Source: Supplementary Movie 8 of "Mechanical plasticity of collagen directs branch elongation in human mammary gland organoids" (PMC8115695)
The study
The authors grow organoids from single primary human basal mammary epithelial cells, taken from reduction mammoplasties and seeded in floating collagen type I gels. They film the organoids by live confocal microscopy and study how cell movement, forces and the surrounding collagen matrix relate to each other as branches grow.

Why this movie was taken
It is a close view of cells of an organoid branch and the collagen around them, with both made visible. Collagen is fluorescently labelled (shown in white/grey; for such experiments the gel is unlabelled collagen mixed 20:1 with Atto 488-labelled collagen). Cells are labelled with sirDNA, a DNA dye that marks nuclei (red). No drug treatment is stated for this movie; the culture day is not given. Single panel, one frame every 10 min, printed clock from 0 to 600 min. Scale bar 50 µm.

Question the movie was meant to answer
How do the cells at the end of the branch and the nearby collagen fibres behave relative to each other over time?

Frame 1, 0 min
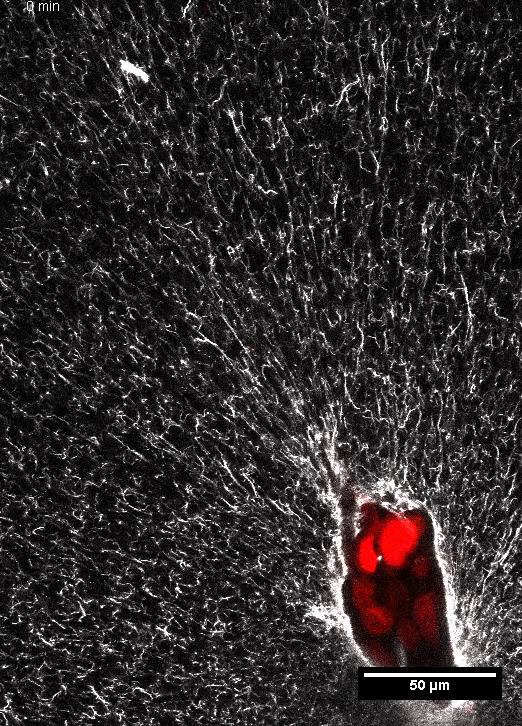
The system is the growing end of a mammary organoid branch, a cord of epithelial cells about 35-40 µm wide, embedded in a collagen I network. In such cultures, basal cells generally grip fibres through integrins and pull on them with actomyosin. Collagen can bear that tension, align and, if strained far enough, stay rearranged, so cells and matrix shape each other. The movie tests how tip movement and fibre displacement are coupled.

The branch has evidently already remodelled its surroundings. sirDNA marks several closely packed nuclei, two of them much brighter near the front, perhaps through differences in dye uptake or chromatin state. Labelled collagen forms a dense sheath along both flanks and also caps the front, so the tip is not facing an open path. One corner of the tip sends a narrow, tapering, nucleus-free protrusion into the gel, and fibres converge on it. Ahead of the branch, fibres fan out along lines pointing back to the tip for well over 100 µm, whereas those far to the side look more randomly oriented. This pattern suggests accumulated pulling, with compaction by cell pushing possibly contributing to the sheath. A single frame cannot show whether force is being applied now or which way the fibres are moving.

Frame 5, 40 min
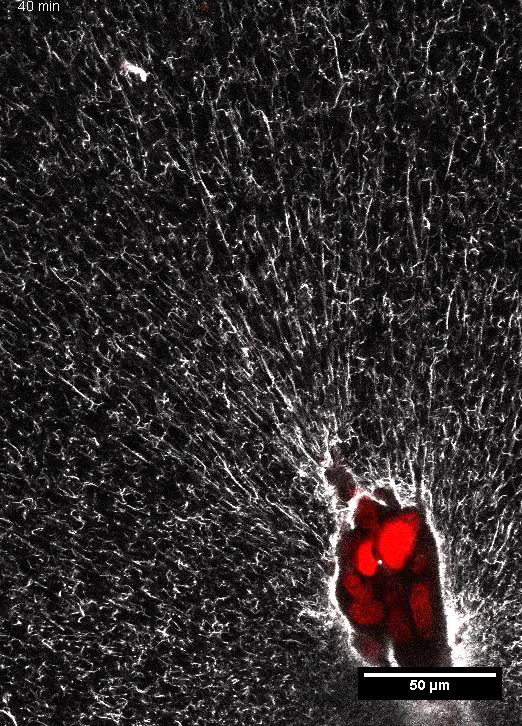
The tip cells are probing the collagen in front of them, while the branch body hardly advances. The two bright nuclei and the speck between them stay almost in place, so cell edges are moving much faster than cell bodies. A blunt, nucleus-free process grows from the front into the collagen cap by 30 min and has collagen strands across its base, as if it has squeezed through the mesh. The corner protrusion also looks thicker, with a waist where collagen hems it in.

No pull toward the branch can be detected yet. Fibres near the protrusion that can be followed from 10 to 30 min end within about 1.5 µm of where they began, mostly shifted away from the branch, as are fibres far ahead. The tip cells may be holding the matrix, probably through integrins and actomyosin, without displacing it. The flank below bulges outward slightly, so cells may also be pushing there.

By 40 min distant fibres are replaced across the whole field, pointing to a focal shift, so the sharper fan and larger corner lobe cannot be read as sudden remodelling.

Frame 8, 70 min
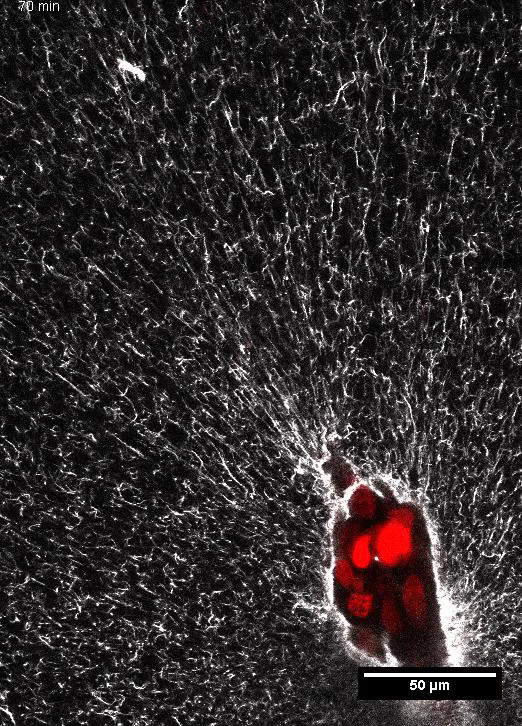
One cell inside the branch is probably entering mitosis. In the rear half of the visible branch, against the flank opposite the densest collagen, a nucleus that was smooth and oval at 40 min becomes mottled by 50 min. By 70 min it is smaller, brighter with sirDNA, and broken into coarse clumps and threads. This gradual change fits chromosome condensation in prophase; apoptotic chromatin would more likely collapse into smooth, dense globules. Neighbouring nuclei do not change this way, so the branch can apparently add cells while its tip remains engaged with collagen.

The tip makes little headway. The corner protrusion holds its place at the convergence of the fibres, while the blunt process narrows and flattens along the collagen cap, perhaps by retracting or leaving the focal plane. A few nuclei, including one just behind the cap, sit up to about 5 µm further forward. Distant fibres change again by 50 min, then hold steady to 70 min without clear inward displacement, so any pulling in this plane is weak or balanced.

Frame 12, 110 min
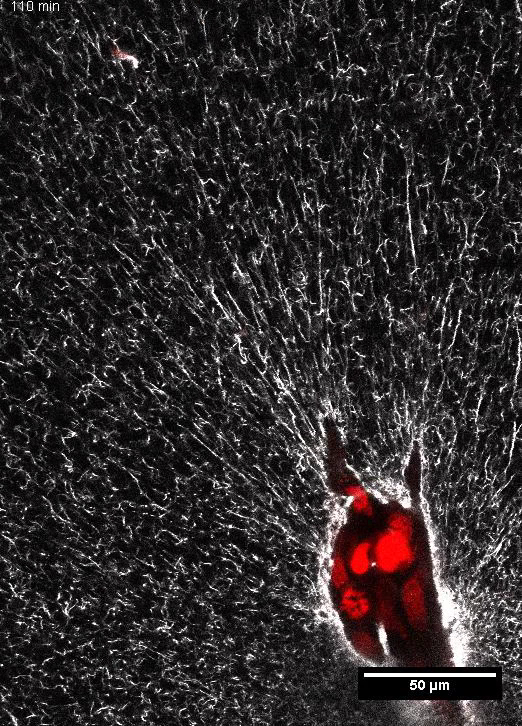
The tip now engages the collagen with two leading processes, while the matrix ahead and the cell mass behind move apart. The original corner protrusion lengthens by roughly 10-15 µm along the converging fibres. A nucleus is clear within its base by 90-100 min, then lies further back in the narrow gap through the collagen cap by 110 min. Nucleus and leading edge thus move separately, and the mesh may be hindering the nucleus.

At the opposite corner, a slender, nucleus-free process becomes well defined by 90 min, where only a thin dark slit was visible before. It tapers into fibres aligned with its tip, which fits contact guidance, though part of it may have entered the focal plane.

Fibres far ahead move about 3-4 µm away from the tip by 110 min, and the branch front and bright nuclei slide back about 3 µm. Collagen beside the branch hardly moves, so simple drift is unlikely. Released tension as tip cells change their grip could cause this, although the plane also changes.

The mottled nucleus becomes a wheel-like rosette, consistent with prometaphase seen end-on, but no metaphase plate or separation follows.

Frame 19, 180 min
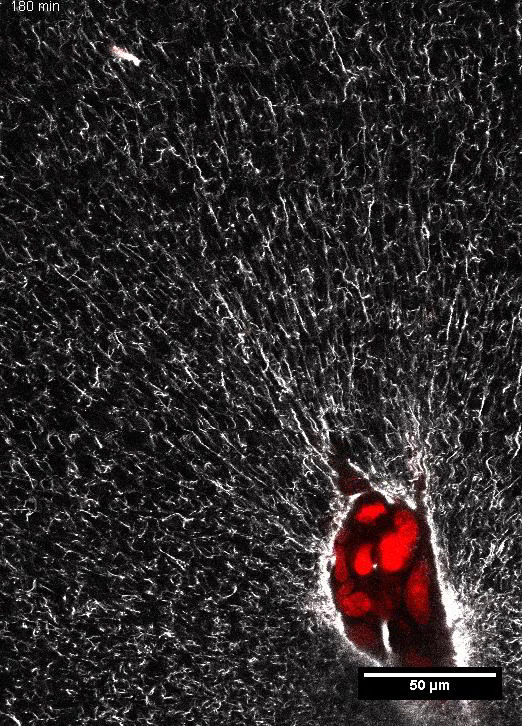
A tip cell enters mitosis just behind the collagen cap while the corner protrusion keeps its place in the matrix. The nucleus wedged in the gap moves back about 6 µm into the branch by 130 min, so it may have been retreating rather than held up by the mesh. It becomes mottled, shows thick chromosome arms by 160 min, then forms a bar across the branch by 170-180 min, consistent with a metaphase plate; no anaphase is visible. A dimmer nucleus that sat behind the cap until 100 min is lost from view as this one arrives, so which of the two is dividing is not certain.

The protrusion meanwhile loses roughly 10-15 µm, as expected if mitotic rounding weakens adhesion, although it may belong to another cell. The opposite process thins too, partly perhaps by leaving focus. Collagen still converges on both sites, so alignment outlasts full extension. Wavier fibres at 180 min could mean slack, or vibration during scanning.

The earlier rosette becomes a small round nucleus by 160 min, then a larger oval, consistent with out-of-plane division followed by nuclear re-expansion, but separation was not seen.

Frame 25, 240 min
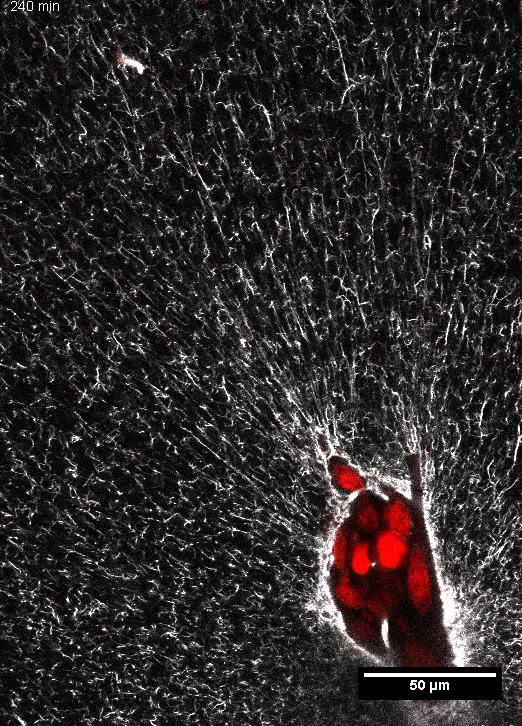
The tip cell divides and places one daughter nucleus in the collagen, while fibres ahead move toward the tip. Within ten minutes of 180 min the metaphase plate is replaced by two compact chromatin masses about 15 µm apart, consistent with anaphase along the branch's long axis. One mass lies inside the corner protrusion beyond the collagen gap, the other in the branch front. The inner nucleus swells, rounds and dims as its chromatin decondenses; the outer one becomes oval, stays brighter and advances about 5 µm. Cytokinesis itself is not labelled. The protrusion therefore probably belonged to the dividing cell, which kept its foothold through mitosis, so a daughter could inherit the leading position.

From 200 to 240 min, the same fibres over more than 100 µm ahead shift about 2.5 µm toward the tip, while collagen beside the branch and the bright nuclei stay nearly still. Traction from the tip fits this, but the shift does not weaken with distance, so deformation of the wider gel or a slight focal change may add to it.

The protrusion is shorter and rounder, with denser collagen at its end. Fibres look straighter soon after 180 min, favouring scan vibration over slack.

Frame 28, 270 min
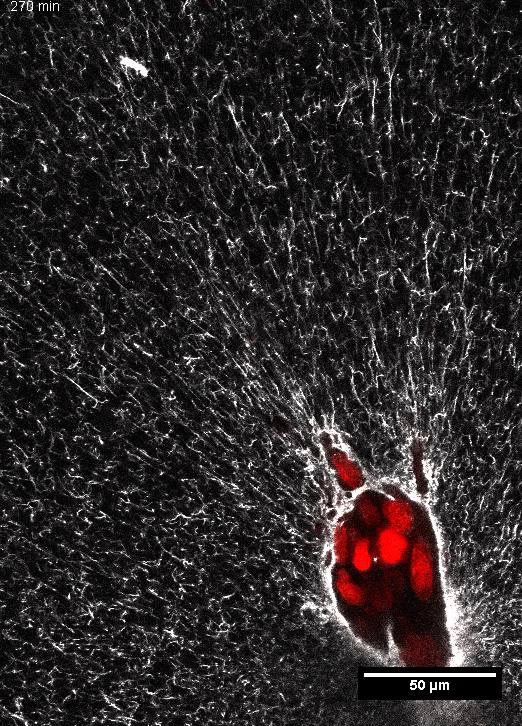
The outer daughter of the recent division now behaves like a leader cell, re-extending along the fibres that converge on its corner. Its nucleus barely shifts between 240 and 250 min, then lengthens along the protrusion's axis and sits about 3-4 µm further forward by 270 min. Ahead of it, the rounded end has become a narrow, nucleus-free point reaching roughly 5 µm or more into dense collagen. This fits re-adhesion and repolarisation after mitosis, with the walls of the collagen gap probably helping to squeeze the nucleus.

The opposite process also reaches slightly further forward, but by 270 min collagen lies across its base, so it seems cut off from the branch. Distant fibres change too, so a focal shift is the likelier reason than a cell detaching, and part of both extensions may share that cause.

The nuclei in the branch body barely move. Leading cells therefore still work the matrix without carrying the branch forward, and no inward flow of distant fibres can be established here.

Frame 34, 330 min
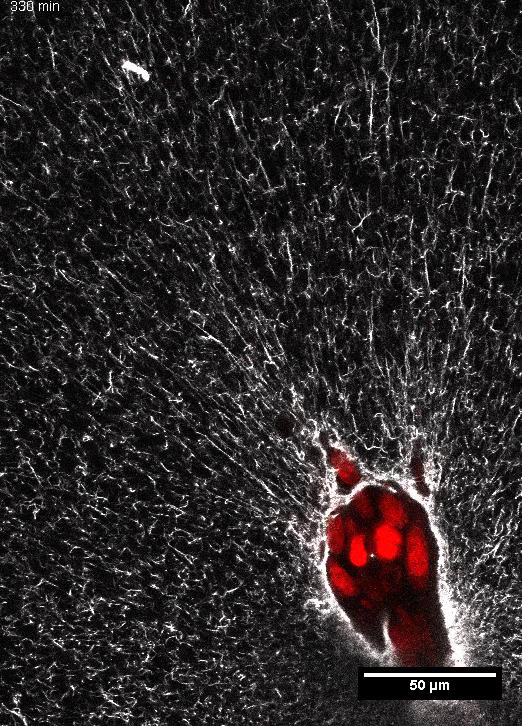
The branch body and the collagen ahead draw closer until about 290 min, then stall, while the leader daughter mostly holds its grip. The two bright nuclei shift about 2 µm forward, mainly by 280 min. Between 270 and 290 min, fibres over more than 100 µm ahead shift about 2 µm the other way, toward the branch. Collagen beside the branch hardly moves, so stage drift alone does not explain this. After 290 min distant fibres show no further net approach. In branches of the same organoid system, cells are known to migrate collectively back and forth and to jam behind slower tip cells (PMC10903482), so a short forward phase that stops is plausible here.

The pointed corner protrusion gains no ground, whereas the inner face of the collagen cap edges forward about 2-3 µm with the body behind it. Actomyosin tension between body and matrix is a possible cause, but is not labelled. The daughter's nucleus becomes dimmer and more wedge-shaped, with a dim front part and a brighter rear, perhaps from continued chromatin decondensation or an overlapping second nucleus.

Small pockets in the collagen beside the near flank close or leave focus. The opposite process stays in place, still separated from the branch in this plane.

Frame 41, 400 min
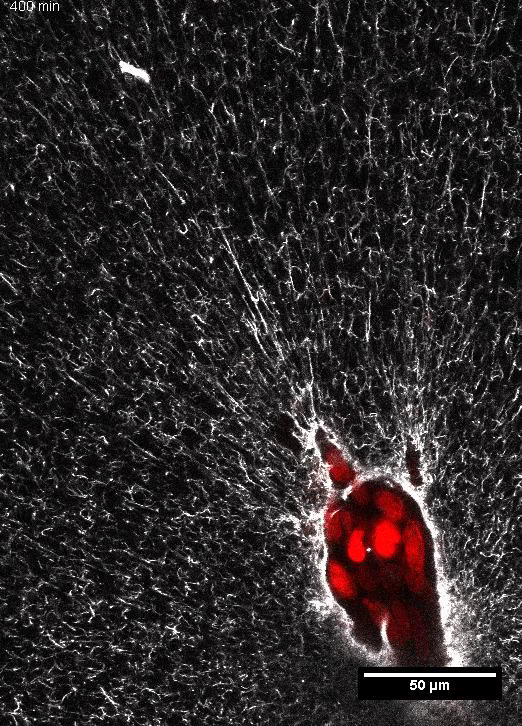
The leader daughter inches forward into collagen that becomes denser around its point. Its protrusion lengthens by about 3-4 µm from around 360 min, but its nucleus hardly moves, so extension again runs ahead of the cell body. The collagen at its point thickens into a bright rim, and straight bundles are visible ahead of it from 350 min, reaching over 50 µm and pointing at this corner. Traction aligning and bundling fibres could do this, but distant fibres also change, so the bundles may simply have entered the focal plane.

Fibres far ahead jump about 2 µm toward the tip at 350 min, then slip back by 400 min. A transient pull is possible, though a focal shift is as likely, and there is no lasting inward movement in this interval.

Beside the point, a small, dark gap in the collagen elongates toward the protrusion by 390-400 min. It may be another cell process crossing the plane, or a matrix void. Fibres also gather at a new spot on the near flank, perhaps around a small lateral protrusion. The bright body nuclei creep forward only 1-2 µm.

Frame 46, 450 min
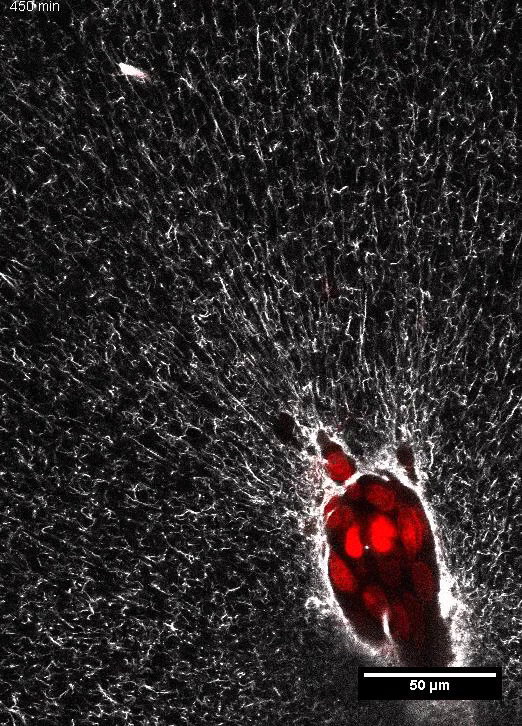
The tip stays engaged with the collagen, but with no net gain by its leader: the corner protrusion holds its foothold and is perhaps 2 µm shorter by 450 min. Behind it, the branch front and the two bright nuclei creep about 2 µm forward, so the body continues to close up on an anchored leader, as expected if tension links them. At 420-430 min the sirDNA in the leader separates into a small dim profile in front and a rounder, brighter nucleus behind, so the protrusion may hold two nuclei or one lobed nucleus.

Within the collagen flanking the leader's base, a speckled sirDNA signal becomes obvious from about 420 min, while dense collagen along the far flank stays free of it. It may be a cell lying just outside the plane or DNA-containing debris trapped in compacted collagen.

The opposite process looks longer at 410-420 min, breaks into separate profiles by 430 min, and is short and blunt by 450 min. Retraction is possible, but distant fibres change around the same time, so the plane probably shifted. The long bundles ahead of the corner are largely gone after 430 min for the same reason. The radial fan persists, suggesting sustained tension or lasting remodelling.

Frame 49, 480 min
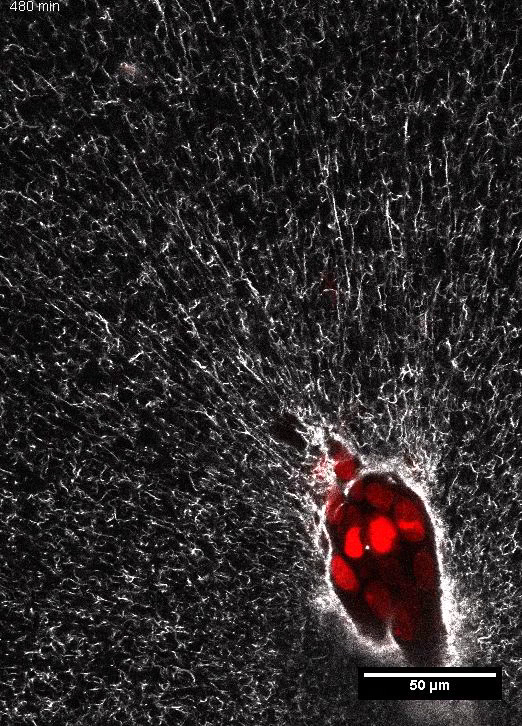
Another cell inside the branch is probably entering metaphase, while the leader keeps its foothold without advancing. Beside the flank opposite the leader, a nucleus next to the two bright ones becomes patchy with sirDNA by 460 min. By 480 min its brightest DNA forms a compact bar about 9 µm long, lying across the branch. This fits chromosomes condensing and aligning on a metaphase plate, with the dimmer oval beside it probably an overlapping nucleus. If so, the spindle lies roughly along the branch axis, as in the earlier tip division, and would add cells lengthwise; anaphase is not yet visible.

The bright nuclei and branch front barely move, while the leader's nucleus looks smaller and sits about 2-3 µm closer to the body. The opposite process and distant clump fade by 470 min, so a focal shift may explain much of that apparent retreat. The dark gap beside the leader lengthens along the converging fibres, perhaps a cell process. The fan still points at this corner, as sustained tension or lasting alignment would predict.

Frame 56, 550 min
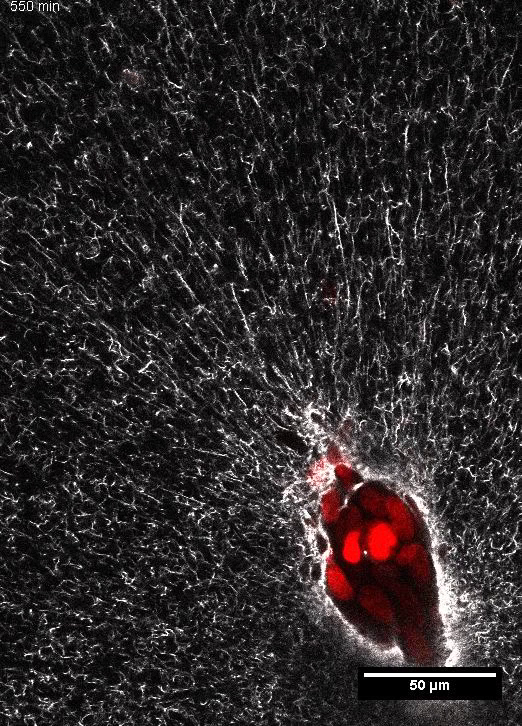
The dividing cell inside the branch has probably completed mitosis, while the branch body and the collagen ahead move rearward together. The chromatin bar persists to 490 min and is gone by 500 min. At 510 min a small, compact, bright mass lies about 8 µm further rearward, then swells and dims into an oval nucleus by 540-550 min. This fits a daughter decondensing its chromatin after anaphase along the branch axis, strengthening the metaphase reading. The forward daughter cannot be told apart from overlapping nuclei, so separation itself was not seen.

From about 510 min the front and bright nuclei shift about 2 µm rearward, and fibres ahead shift 2-3 µm the same way. Collagen beside the branch moves less, roughly 1 µm, so drift explains only part of this; the branch may be drawing attached collagen back with it.

The leader's nucleus narrows to a wedge in the collagen gap, through squeezing or a changed optical section. Beside it, the speckled sirDNA signal in the collagen grows stronger. A flank nucleus becomes clearer, perhaps a following cell, and dark pockets reappear in the sheath, possibly processes or voids. The fibre fan still converges on this corner.

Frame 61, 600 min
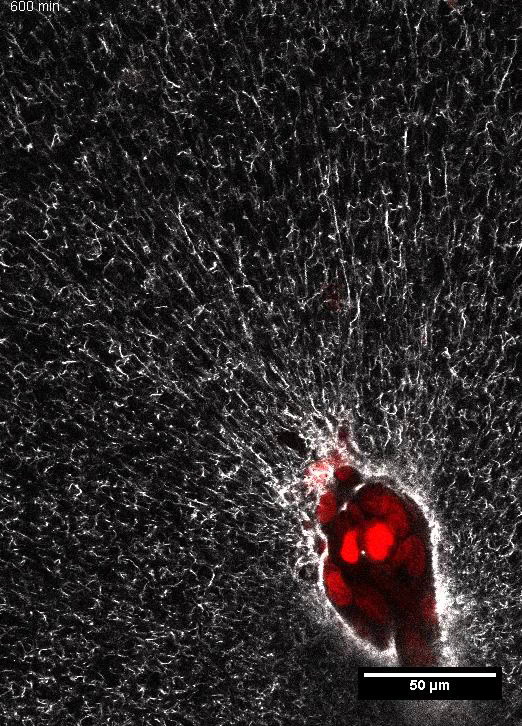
The tip ends the movie still engaged with deformed collagen but apparently at a different spot, without carrying the branch forward in this interval. The leader's nucleus changes from a wedge in the collagen gap to a compact, rounded profile by 600 min, probably because squeezing eases, although a slightly different optical section could do the same. The narrow point that the collagen rim had enclosed is no longer visible after 550 min. Instead, a profile with faint sirDNA haze stands about 15 µm ahead of the nucleus and roughly 10 µm to the side of the old point, framed by collagen strands. This is probably a thin cell extension, so the leading cells may have exchanged one attachment site for another.

The dark gap beyond the old point lacks this haze, so a matrix void is at least as likely as a cell process. The speckled sirDNA signal stays strong in the collagen beside the leader; its source is unresolved.

Distant fibres change at 570-580 min and then return to nearly their 550 min pattern, and those recognisable at both times show no inward movement beyond about 2 µm. Alignment therefore persists without clear further pulling, as held tension or lasting remodelling would both allow.

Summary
The tip of this mammary branch works as a self-renewing cell group that grips, releases and regrips collagen it has already remodelled. At 0 min, a dense sheath encloses the cells and fibres fan out from one corner for over 100 µm, as past pulling would produce. The corner protrusion lengthens by about 10-15 µm by 110 min, when a second process stands at the opposite corner; meanwhile the collagen ahead moves outward and the branch body slides back. A tip cell forms a metaphase plate at 170-180 min and divides by 190 min. One daughter nucleus lies in the protrusion and becomes the new leader, re-extending by 270 min, as body and collagen close on each other again until 290 min. A second division inside the branch is probable at 480-550 min. By 600 min the opposite process and the old corner point are no longer visible, and a narrow profile stands about 10 µm to the side of that point. The inner face of the collagen cap advances about 12 µm by 480 min and about 9 µm net, partly perhaps through focal change. Integrin-based, actomyosin-driven traction is the likely motor, but neither is labelled.

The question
The movie answers this partly. Leading cells extend and retract where fibres converge, and their contact sites change: the opposite process comes and goes, and the corner point shifts late. This agrees with the authors' description that leading cells change attachment sites instead of holding the same fibres. Aligned fibres outlast individual contacts. The matrix also moves both ways. Fibres ahead move about 4-5 µm away between 60 and 120 min, while the body moves back about 3-4 µm. At 200-240 and 270-290 min they return by about 2.5 and 2 µm, while collagen beside the branch hardly moves, so drift alone cannot explain it. Fibre and body move rearward together at 510-550 min. Traction and its release fit, but displacement does not decline with distance, and focal shifts repeatedly replace fibres, so deformation of the wider gel may contribute. Force is not measured, and held tension and lasting remodelling cannot be separated.

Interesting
Division may hand over leadership. The tip cell's daughters separate along the branch axis at about 190 min, and the outer one occupies the foothold. The division is clear; inheritance of adhesions is a guess. Membrane and paxillin reporters, with 3D tracking of many tip divisions, would test both inheritance and orientation bias.

A speckled sirDNA signal builds up in the collagen beside the leader, obvious from about 420 min and still strong at 600 min, while dense collagen on the far flank stays free of it. Its growth is certain; its source is not. It could be a cell just outside the plane or DNA-containing debris. 3D imaging with membrane and viability markers would tell. The leader's nuclear shape is equally uncertain, because two profiles appear there at 420-430 min; the mesh may squeeze one nucleus, or two may overlap.

Two nuclei stay much brighter with sirDNA for 10 h without visibly dividing. They could have higher DNA content, perhaps from G2 arrest or polyploidy, or retain more dye because of weaker efflux. The dye itself can induce DNA damage responses and G2 arrest in other human cells (PMC5962532). Integrated DNA measurements, a FUCCI reporter, lower dye doses and an efflux inhibitor such as verapamil would distinguish these.

